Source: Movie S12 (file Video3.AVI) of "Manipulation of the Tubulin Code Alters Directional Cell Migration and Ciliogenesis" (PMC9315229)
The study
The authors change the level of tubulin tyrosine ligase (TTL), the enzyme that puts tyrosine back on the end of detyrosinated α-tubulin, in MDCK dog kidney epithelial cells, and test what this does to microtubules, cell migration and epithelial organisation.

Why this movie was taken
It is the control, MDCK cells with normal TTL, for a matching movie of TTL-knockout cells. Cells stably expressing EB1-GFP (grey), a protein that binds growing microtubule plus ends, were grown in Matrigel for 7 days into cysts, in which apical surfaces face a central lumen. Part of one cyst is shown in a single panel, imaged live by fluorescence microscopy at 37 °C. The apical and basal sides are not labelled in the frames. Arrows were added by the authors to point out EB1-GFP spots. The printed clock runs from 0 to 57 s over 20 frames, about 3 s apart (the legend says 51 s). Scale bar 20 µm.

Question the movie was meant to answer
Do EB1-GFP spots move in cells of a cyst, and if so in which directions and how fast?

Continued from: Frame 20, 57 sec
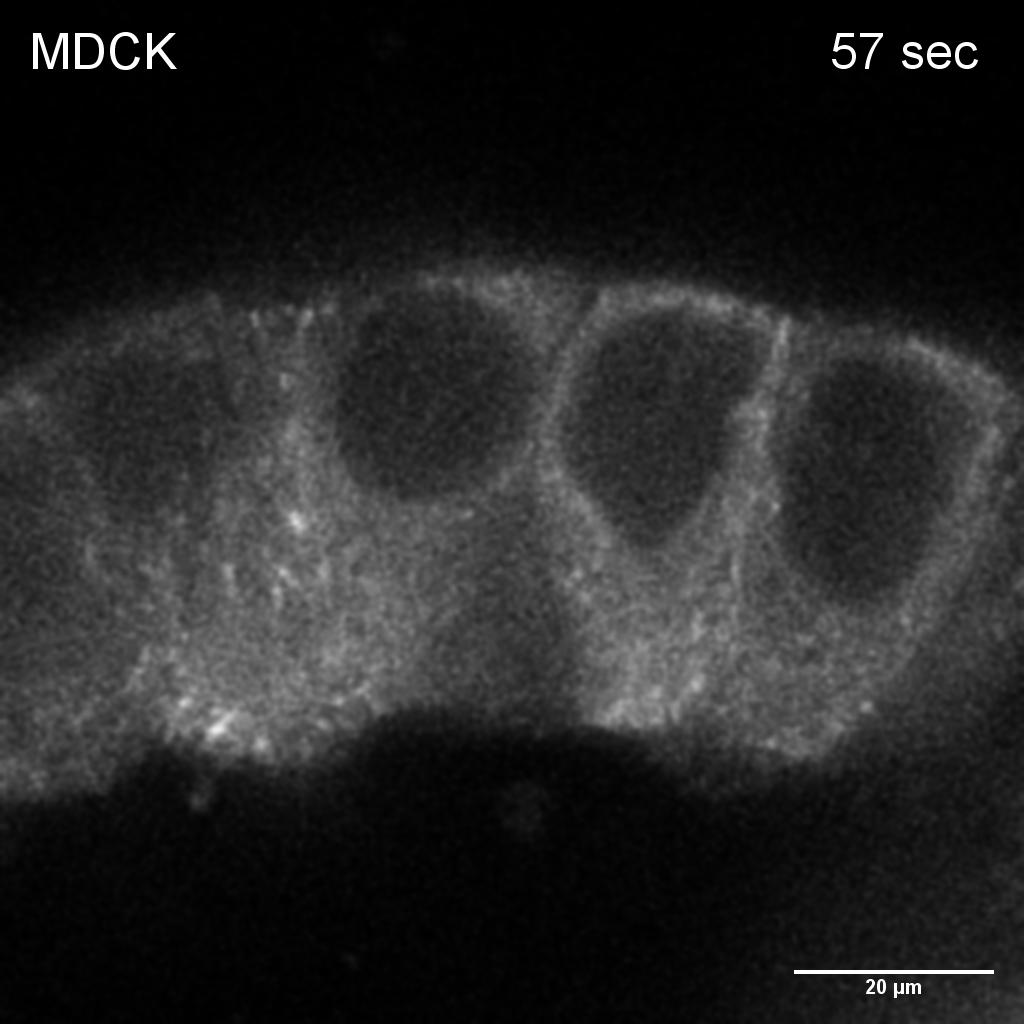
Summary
The cyst wall is a single layer of polarised MDCK cells. They lengthen microtubules by adding tubulin at plus ends, and EB1-GFP marks those ends while they grow. I infer that the lumen-facing border is apical and the smooth outer border basal.

Throughout 0–54 s, comets advance basally through the cytoplasm and beside nuclei. One in the left neighbour covers nearly 10 µm from 0 to 24 s, if it is a single tip, and slows near the end. Another hugs a nuclear edge and pauses at 18–21 s. A third leaves the central cell's apical region at 33 s and is followed basally to at least 48 s. One short comet crosses the cytoplasm at 30–39 s. The arrowed spots at the luminal cortex barely move, and little directed growth is seen in the last 3 s. The central cell keeps EB1 concentrated at its luminal cortex throughout, although individual spots come and go. Its luminal border recedes basally by about 2 µm, mostly after 24 s, while nuclei hardly shift, so cell or focus changes gradually; this is much slower than the comets.

Basal growth could extend tracks along the cell's length, but the movie does not test function. Normal TTL is the control condition here, so its effect cannot be judged without the knockout.

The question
Largely yes. Many EB1-GFP spots move, and the main direction is basal: of roughly 30 spots followed over at least 9 s and moving more than 1 µm in a consistent direction, over three quarters run basally, four or five sideways and only one or two apically. About as many spots are near-stationary. Basal speeds are mostly 0.2–0.3 µm/s, averaging 0.4 µm/s in the longest track and near 0.5 µm/s over one 9 s stretch.

The authors' legend describes the arrowed spots as comets oriented to the apical membrane. Each lies at that membrane, but neither clearly travels toward it by more than about 0.5 µm. The arrow in the second series passes from a fixed bright spot to a fainter one about 2.5 µm away, so a sideways growth speed cannot be read from it.

Single-plane imaging and 3 s sampling miss tilted or short paths and can confuse neighbouring tips. By the printed bar, nuclei are about 17–20 µm wide, large for MDCK cells, so calibration should be checked. The 51 s legend would raise speeds by about a tenth.

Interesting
1. The central cell holds a lasting EB1-rich apical site, bright at 45 s and with short arms by 51–57 s. It could be a centrosome, a non-centrosomal anchoring site or a place where plus ends converge; MDCK cysts are known to have both apical centrosomes and junction-associated minus-end anchors (PMC5356440). Confidence is moderate that EB1 persists there and low on its identity. Faster volumetric imaging with γ-tubulin, CAMSAP3 and centriole markers, plus microtubule regrowth after cold treatment, would test this.

2. Basal movers far outnumber apical ones, yet EB1 is brightest at the apical cortex, where spots hardly move. Plus ends might stall there, grow out of the plane, or start there before running basally, as the comet leaving at 33 s does. Confidence is high for the basal bias among tracked spots and low for the cause of the apical enrichment. Three-dimensional tracking of many tips, before and after disrupting apical actin, would separate these.

3. The cell between the central and arrowed cells has cytoplasm below its nucleus about half as bright as theirs, and few comets are distinct there, although one runs basally at 42–54 s. Lower EB1-GFP expression or a different section through the cell could explain this. Confidence is high for the dimness and low for the cause. Z-stacks and endogenously tagged EB1 would show whether expression level affects comet number or speed.

